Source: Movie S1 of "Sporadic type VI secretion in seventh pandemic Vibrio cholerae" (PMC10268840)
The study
The T6SS is a contractile machine that injects toxic effectors into neighbouring cells. The authors test T6SS activity in seventh pandemic (7PET) V. cholerae strains under standard laboratory conditions, using killing assays, Hcp secretion blots and single-cell imaging.

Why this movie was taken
It follows single cells of the 7PET strain A1552, otherwise wild-type, over time, to complement snapshot images. The strain carries a VipA-sfGFP translational fusion, which labels the T6SS sheath protein (green); cell bodies are in phase contrast (grey/dark). Cells lie on an agarose pad under a coverslip. No other bacterial species or inducer is mentioned. One image per minute for 30 min; drift corrected and GFP brightness/contrast adjusted. Three independent replicates were performed; the frame count (about 94 distinct) and the different first and last fields suggest they are shown one after another, but this is not stated. No clock or scale bar is visible in the frames supplied.

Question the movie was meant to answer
Do cells of this strain assemble T6SS sheath structures, in which cells, and how does the signal change over 30 min?

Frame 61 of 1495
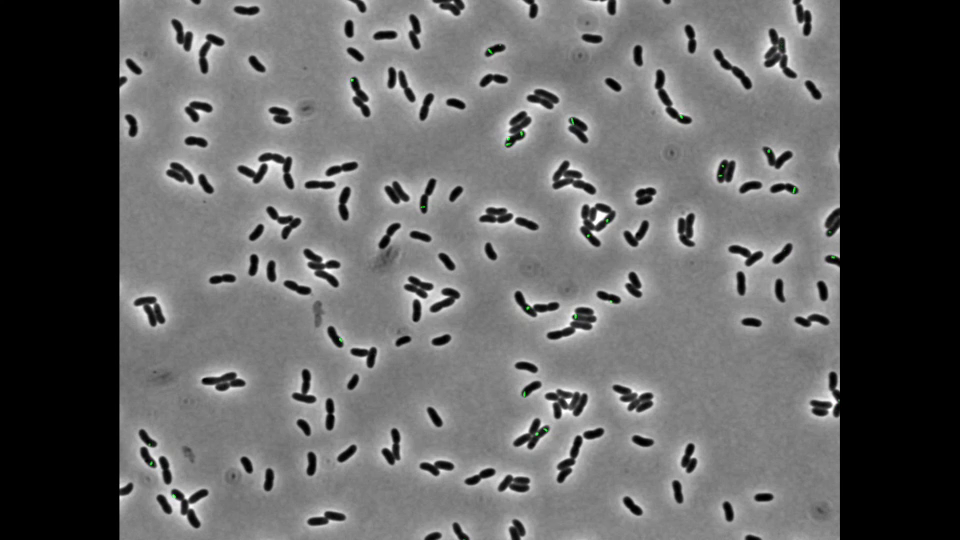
These *V. cholerae* cells carry the T6SS, a contractile injection machine. From other work, a membrane complex anchors a baseplate, from which an inner Hcp tube tipped with VgrG and effectors grows across the cytoplasm, wrapped in a VipA/VipB sheath. The sheath assembles in 20-30 seconds and contracts within milliseconds, driving the tube outward, possibly into a touching neighbour; ClpV then disassembles it over tens of seconds for reuse [PMC4632598]. VipA-sfGFP therefore concentrates in assembled sheaths, while free subunits give only a diffuse signal. One image per minute can show which cells build sheaths and how often, but will usually miss the contraction itself. The experiment asks whether pandemic A1552, described as largely T6SS-silent in standard laboratory conditions [PMC9213491], builds the machine without an added inducer.

It already does in the first image, but only in a minority: roughly two dozen of some 250 cells hold bright VipA foci or short bars, some crossing the cell's width as an extended sheath would. Compact dots could be short, contracted or end-on sheaths. Most cells, including nearly all in the close-up, show none, and positive cells often touch dark sisters, so contact alone does not explain the difference; variable expression between cells probably does. Many cells are constricted or paired, so they are partway through division, though one image gives no growth rate. A few pale bodies are probably lysed ghosts, of unknown cause.

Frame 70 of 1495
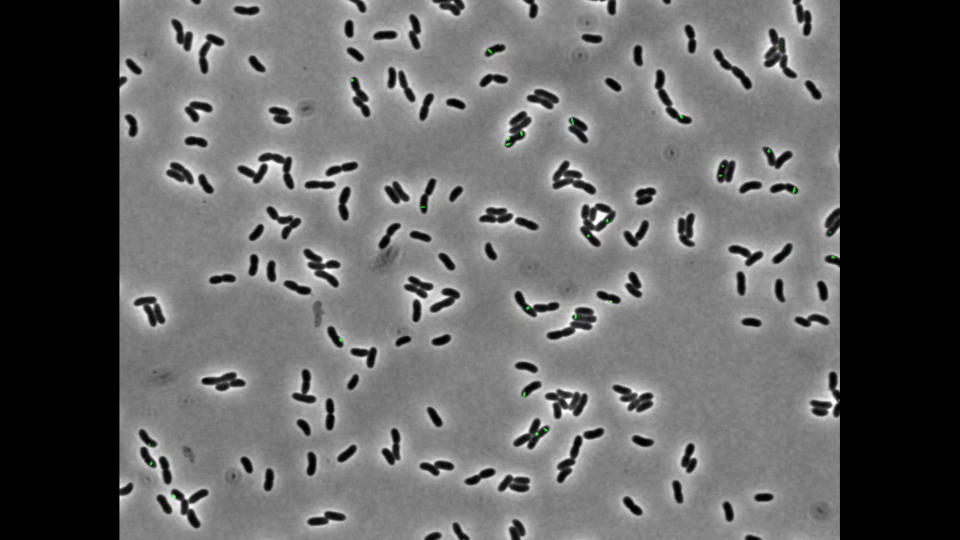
The bacteria show no visible change over this interval: every VipA focus and bar keeps its place, length and brightness, no dark cell gains a sheath, and no cell grows or divides. With about 94 distinct images spread over 1495 frames, each image is probably held for around 16 frames, so this is most likely the same one-minute exposure still on screen. The lack of change therefore does not show that the sheaths are stable. In other work, *V. cholerae* sheaths assemble in tens of seconds and are taken apart by ClpV within a minute or so, and turnover here can only be judged at the next real time point.

The held image does show that sheaths are clustered within cells. One constricted cell, or pair of daughters, carries about three structures near its ends while the adjoining cells have none, which fits some cells making far more T6SS components than others, though VipA foci alone cannot prove this.

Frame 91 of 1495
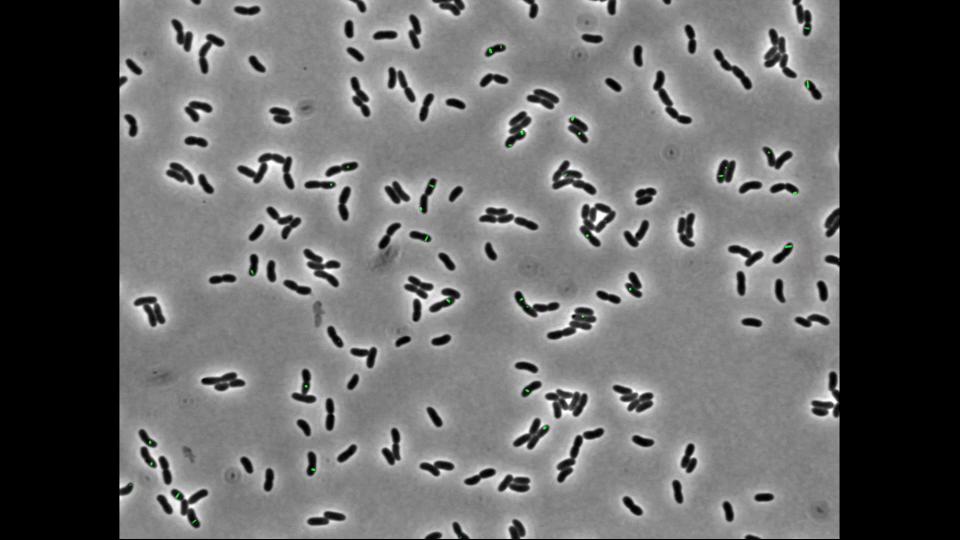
The cells are now turning over their T6SS sheaths, across what are probably two one-minute exposures. VipA structures appear in cells that were dark and vanish from others, while the cell bodies barely change. In the end cell of a chain, a bar spanning the cell shortens to a compact polar focus that is still there one image later. This fits a sheath that fired and contracted and was not yet fully disassembled by ClpV, although a tilted or rebuilt sheath could look similar. Another chain's bar shrinks to a focus and then disappears, as disassembly would predict.

Some structures persist: one lone cell gains a bar that remains in the next image. This may be a stable extended sheath or a rebuilt one.

Several isolated cells build sheaths, so touching a neighbour is not required. Positive cells rise from about two dozen to about thirty, so a single snapshot undercounts cells able to assemble the machine. No lysis is visible, probably because sisters share immunity proteins.

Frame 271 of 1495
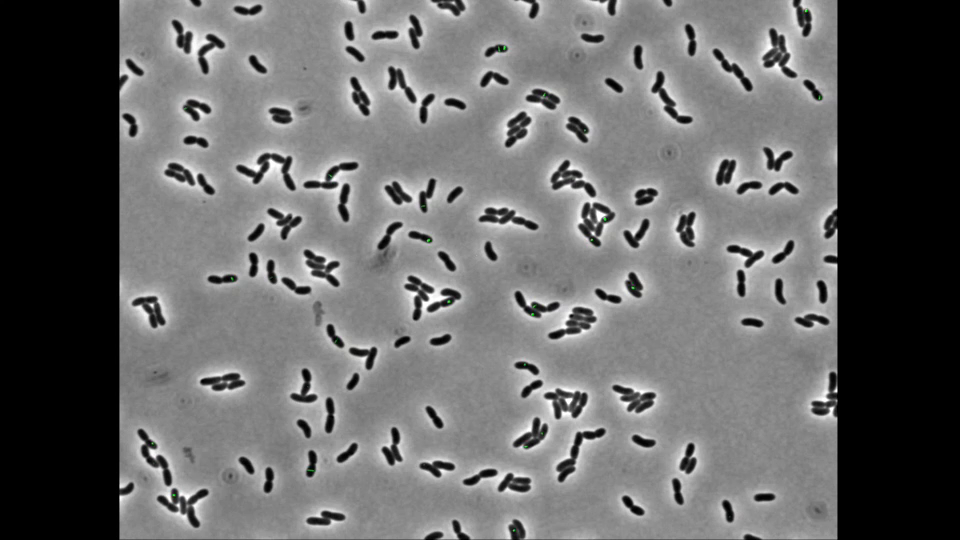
The active cells build, lose and rebuild T6SS sheaths over about 12 minutes, so the machine is being recycled rather than used once. One lone, constricted cell holds a VipA bar near one end for about two minutes, then a compact focus at that pole that fades to nothing, and about four minutes later a new short structure in the same half, also gone by the end. That order fits extension, contraction and ClpV disassembly followed by reassembly, though the contraction itself falls between exposures. A nearby touching pair likewise goes dark and lights up again.

Across the population, assembly first climbs and then falls: VipA structures rise from about 35 to about 40 in the first four minutes, then drop to about 25, and the total signal held in sheaths falls by more than half. Halving the brightness of every sheath at the peak would hide only about a fifth of them, so bleaching alone is unlikely; fewer machines are probably being assembled.

The same cells often light up again while several neighbours, including a whole cluster, show no sheath at any sampled moment. This supports lasting differences in T6SS expression or readiness between cells. Constrictions deepen and several rods kink at the septum, so division continues, and no cell visibly lyses.

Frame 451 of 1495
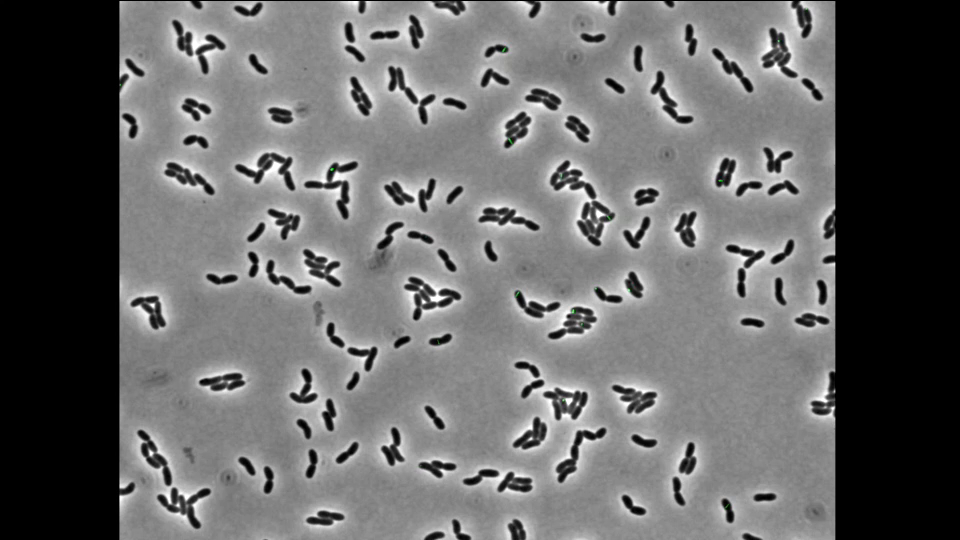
The T6SS-active cells keep cycling over about another 12 minutes, and one two-cell chain goes through the sequence twice. Its outer cell holds a VipA bar near the free pole for three images; the bar then gives way to a compact polar focus and goes dark, and a new bar near the same pole, about seven minutes after the first, is again replaced by a focus. This fits extension, contraction, ClpV disassembly and reassembly. The recurring position suggests a reused anchor; in *E. coli*, baseplate proteins docked to the membrane complex form stable, static clusters on which sheaths polymerise [PMC4604203].

A four-cell cluster dark at first gains a bar in one cell, so some dark cells are only between assemblies or starting late. Many others remain dark throughout, so lasting differences between cells remain likely.

The decline from the earlier peak of about forty structures continues, to about sixteen, and the signal held in sheaths nearly halves again. Remaining structures are also dimmer, so some bleaching or a smaller VipA supply probably contributes, but a fall this steady is unlikely to be chance. Many constricted rods kink at the septum into offset daughters, so division continues with little elongation and no visible lysis.

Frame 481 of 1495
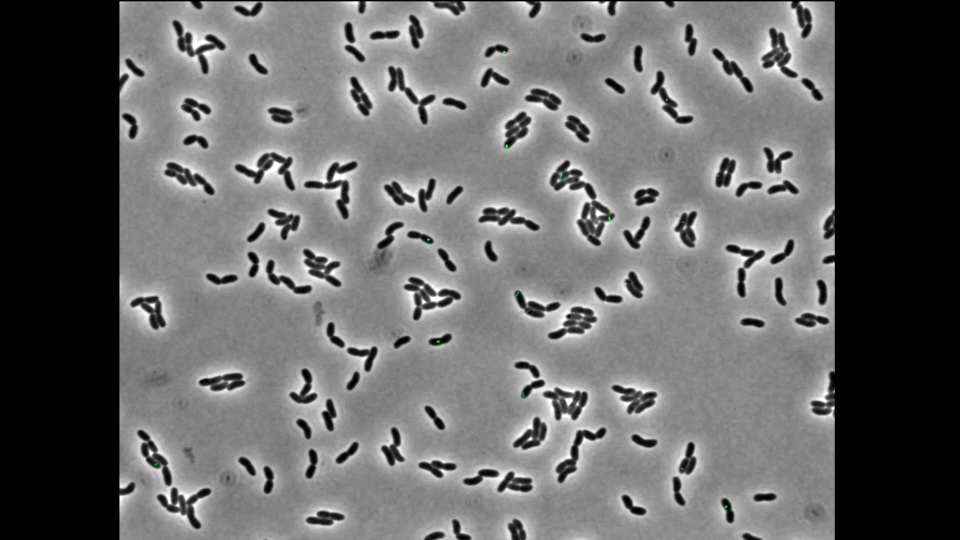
Several T6SS sheaths appear to fire together within about two minutes, though in unrelated cells, so this is probably coincidence rather than a shared trigger. In a lone rod and in a corner cell of a triangular cluster, a VipA bar holds through two sampled images, then is replaced by a compact, brighter focus. Contraction would do this by packing the same subunits into a shorter, wider sheath. Loaded sheaths can thus apparently wait a minute or more before firing.

Other cells show the later steps: in a packed cluster, foci seen in two images are gone by the third, consistent with ClpV disassembly. Meanwhile, dark cells in other chains gain a focus or bar between successive images. A new focus could be a young sheath or one that already extended and contracted within that minute.

Gains roughly balance losses, leaving about sixteen structures, less than half of the peak reached six minutes into the record. Assembly therefore seems to have settled at a low level, although two minutes are too short to be sure. Cell bodies barely change, and none lyses.

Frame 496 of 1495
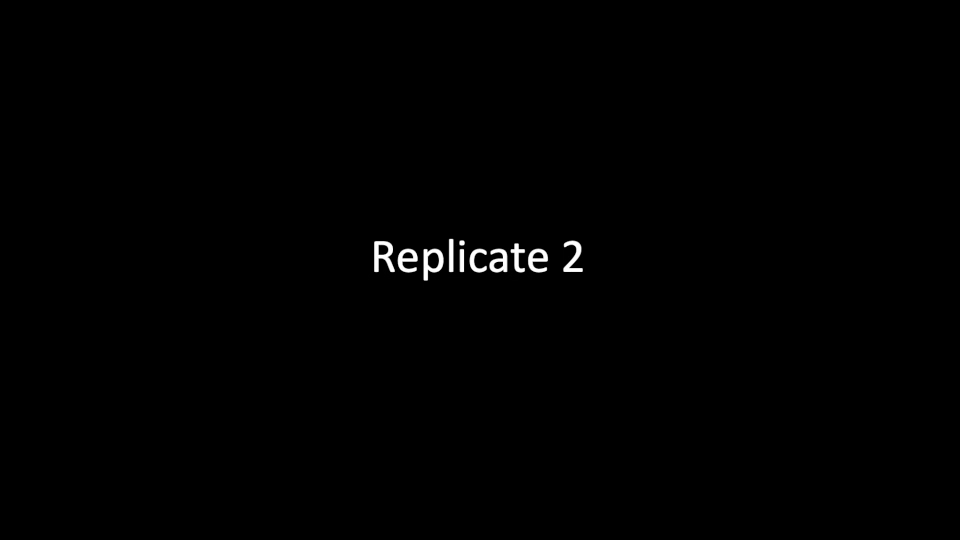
No cells are visible at this moment: a title card announces a second replicate, so the first population's record ends here and the bacteria that follow will be a separate sample. The missing VipA signal is therefore not sheath loss. The card also confirms that the replicates play one after another, the first as 29 one-minute images.

That first population was still T6SS-active when last seen, with VipA foci or bars in a minority of cells, both in clusters and in lone rods. A1552 thus kept assembling and recycling sheaths throughout, without prey or an added inducer, but fewer at once: structures rose from about 25 to about 40 in six minutes, then fell to about sixteen. Sheath turnover alone does not show that effectors reached or harmed a neighbour.

The next population can test whether this course is reproducible. If sheath number again climbs and then declines, a response to plating, time on the pad or GFP bleaching becomes likelier than chance.

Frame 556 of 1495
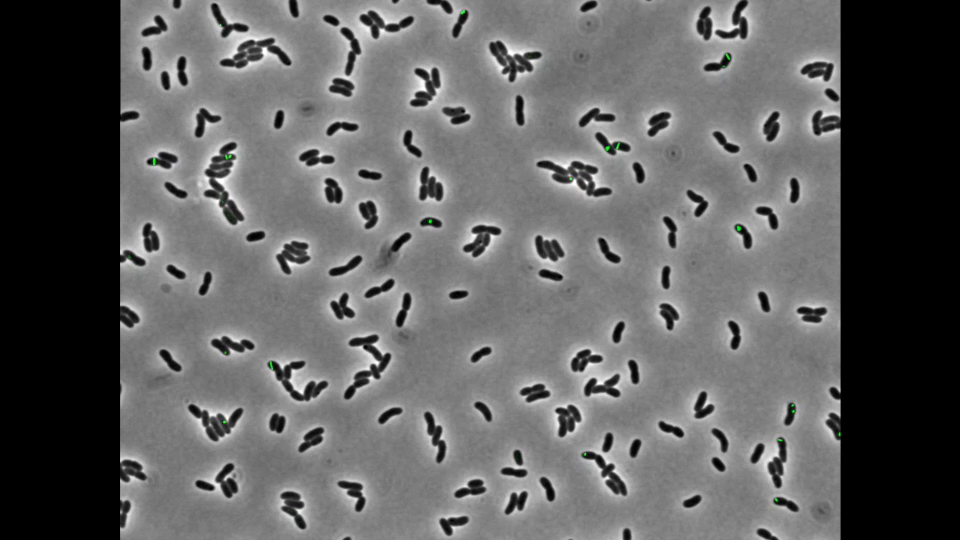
A separate A1552 population also assembles T6SS sheaths without added prey or inducer, so the activity is reproducible and again limited to a minority. Roughly 15 to 20 of some 250 cells hold VipA foci or bars, in lone rods, pairs and clusters alike. That overlaps the first replicate's later range and is below its early two dozen, so the level probably varies with chance or between samples, though one image cannot reveal a trend.

In one small group, a cell holds a bar across its full width while its touching sisters are dark, as expected of an extended sheath that has grown to the opposite envelope. In a stacked cluster, one cell carries at least two bright structures, so it probably runs several machines at once. A few cells lower in that cluster show only weak, grainy VipA signal, perhaps unassembled subunits or out-of-focus sheaths. Many rods are constricted, consistent with active division.

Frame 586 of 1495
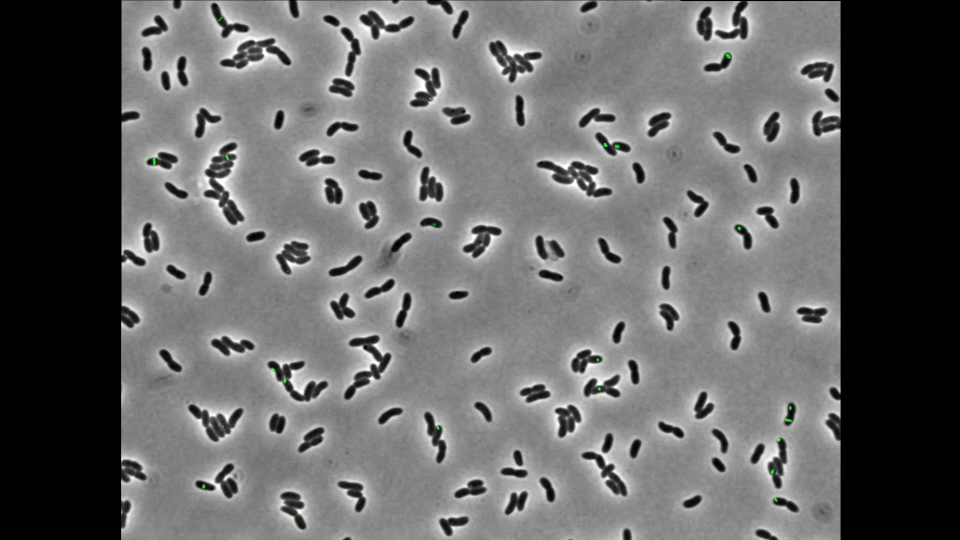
The T6SS-active cells go through assembly, contraction and disassembly, probably over two minutes, so the second population recycles its sheaths as the first did. In the end cell of a pair, a VipA bar seen in two images becomes a compact polar focus, and a cell in a nearby touching group does the same, fitting contraction between exposures. Another cell's bar shrinks to a focus a minute earlier and then fades, as ClpV disassembly predicts. One cell keeps its full-width bar throughout, so extended sheaths may wait before firing, though rebuilding at the same site could look similar. Several dark cells gain foci or bars, roughly balancing losses.

In a small side-by-side cluster, one inner cell abruptly turns pale between the last two images, the first lysis seen here. It has lost its dense cytoplasm, but neither it nor its sisters showed a sheath in these images. A T6SS hit is therefore unsupported, especially as sisters should share immunity; envelope failure or prophage induction are alternatives.

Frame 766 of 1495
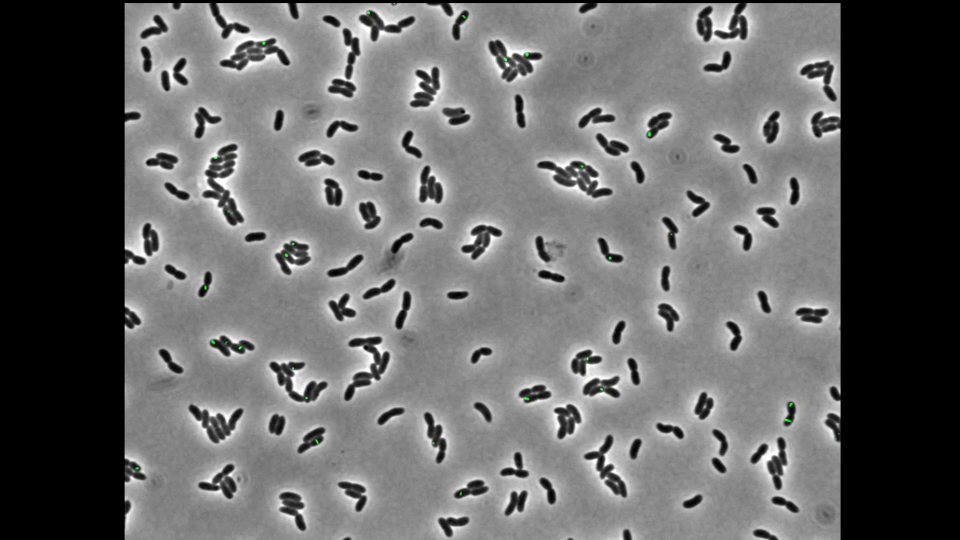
The T6SS keeps cycling over about 12 minutes, and the work passes to a largely different set of cells. Of some twenty structures at the start, only about four sit in bodies also lit at the end, and many formerly dark cells carry VipA foci or bars, so far more cells can build the machine than one snapshot shows. A side-by-side pair loses its sheath and rebuilds one, while a dark row of cells ends with about three foci.

One lone curved rod shows the subunits themselves being recycled. Its compact VipA focus disappears, the signal spreads evenly through the cell for two images, and a minute later it has gathered into a single new structure that lasts several minutes. This is what ClpV release of VipA into a soluble pool, followed by reassembly, would look like. Structures in the whole field jump from about twenty to about thirty within a minute and then stay between about 24 and 34, arguing against simple bleaching or decline here.

Beside the cell that lysed earlier, a touching sister also breaks down into granular debris about eight minutes later, while another neighbour stays intact. No sheath is visible in this group, so shared damage or prophage induction seems likelier than T6SS attack, though a brief firing could be missed.

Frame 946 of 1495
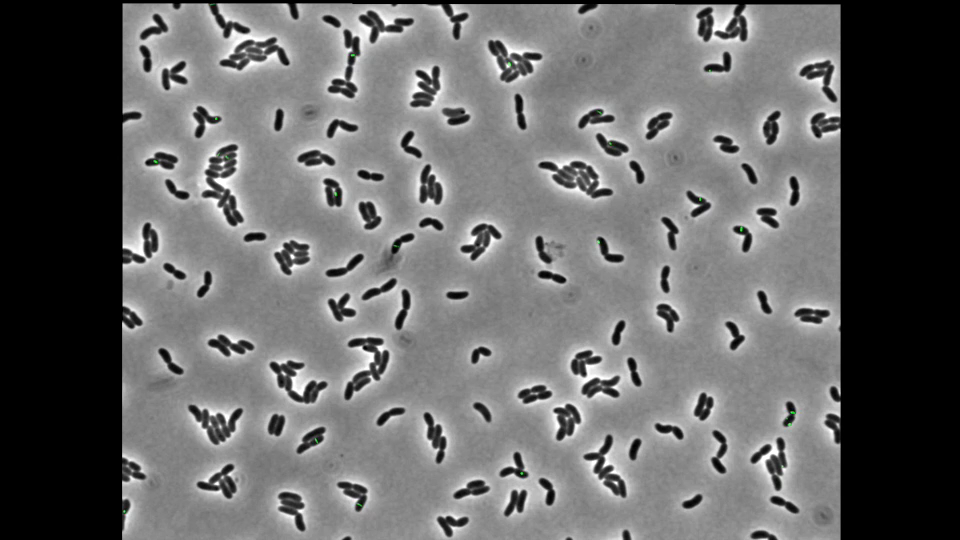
The T6SS-active cells keep reusing their machines over about another 12 minutes, and one cell of a touching pair completes a full cycle. Its VipA bar becomes a compact focus at the cell edge, fades, and is replaced by a new bar at nearly the same site. This fits contraction, ClpV disassembly and reassembly within about four minutes, perhaps on a retained membrane complex. The new bar is then present at nearly the same place in each of the last five images, so a sheath waiting in its extended state is likelier than repeated rebuilding.

Activity comes in bouts. The row that had about three foci loses them within about four minutes and stays dark at every later sample, whereas another lone pair shows VipA structures throughout. In a third pair, the signal moves from one cell to the other. Subunit supply or anchor availability may set this rhythm.

The population also fluctuates: structures fall from nearly thirty to about sixteen halfway through, climb back to about twenty-five and end slightly above twenty, so a low count can recover. The debris shows no further spread: its intact neighbour survives and bends at its septum into two daughters.

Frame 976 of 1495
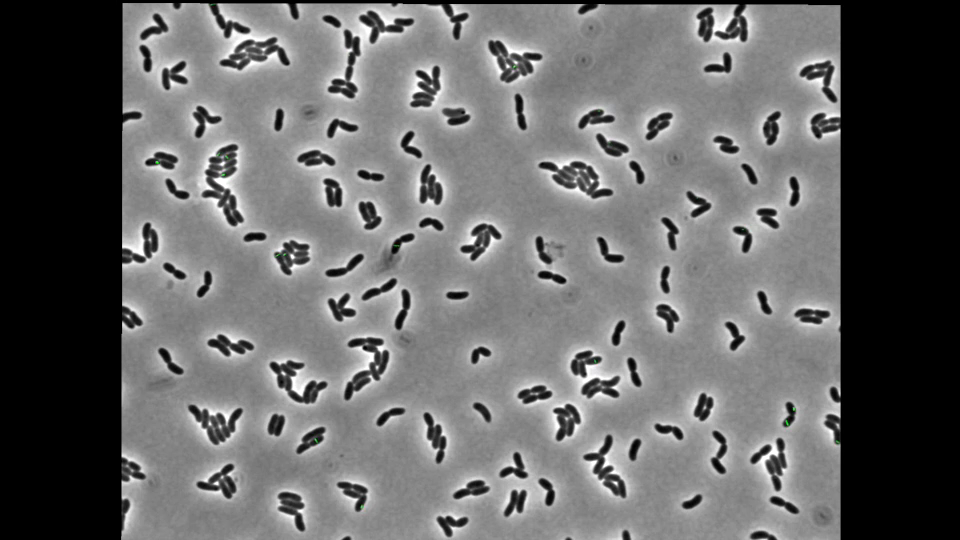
The population loses T6SS sheaths faster than it builds them over two one-minute exposures, almost entirely in the second. VipA structures fall from slightly above twenty to about fifteen, equal to the lowest count so far. In one small group, a bright VipA focus shrinks and then vanishes, while another cell's bar becomes a compact polar focus and then dims, fitting contraction followed by ClpV disassembly. The sharp, bright bars that remain argue against bleaching alone. Counts this low recovered earlier, so a chance bunching of disassembly is possible, but the total signal held in sheaths is now the lowest of this sample, so a real decline may lie underneath.

Assembly has not stopped. In a cluster that carried sheaths minutes earlier but was dark at the start of this interval, two apparently touching cells each gain a short bar within the same minute, and both persist. This may be coincidence, or contact between sisters may help; two structures cannot decide. In a lone pair, one cell's focus fades and gives way to a bar, suggesting rebuilding within about two minutes. Elsewhere, the bar seen in earlier samples stays in place, strengthening the case for a waiting sheath. No further cell lyses.

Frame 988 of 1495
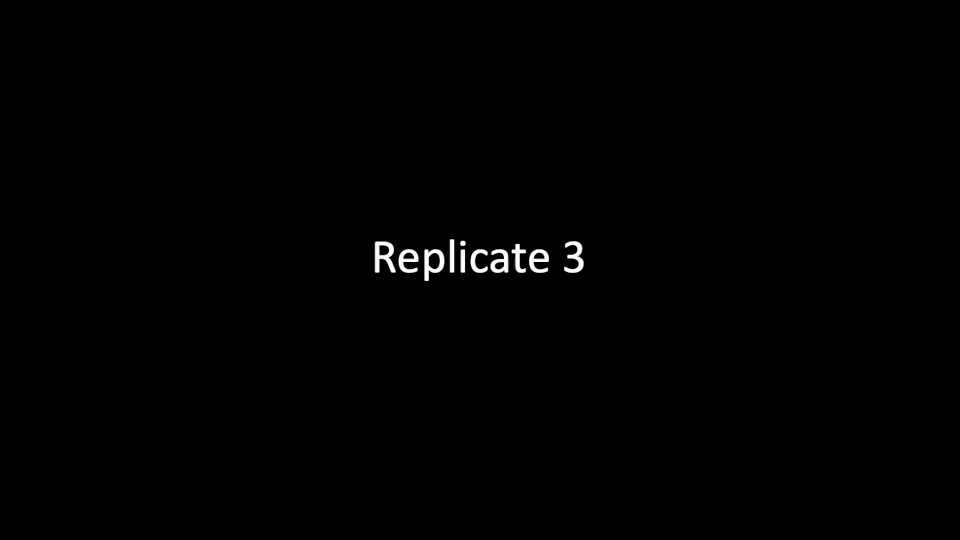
No bacteria are visible now: a title card announces the third replicate, so the second population's record has ended and the missing VipA signal is not sheath loss. That population still held sheaths when last seen, as about fifteen foci or bars, including in clustered cells and a lone pair. Its late drop cannot be followed further.

Two separate A1552 samples have now assembled and recycled sheaths without prey or an added inducer, each time in a minority of cells at any moment. Both also followed a similar course: sheath number rose in the first three to six minutes, from about 20-25 to 30-40 structures, and ended at about half its peak or less. The second stayed high for longer and rebounded once, so turnover fluctuates around this trend, and both a response to plating and slow bleaching or depletion remain possible.

The third population can test whether the rise and fall recur, as nutrient or oxygen limitation on the pad might cause. It can also show whether lysis, seen in only two touching cells of the second sample, ever follows a neighbour's sheath contraction.

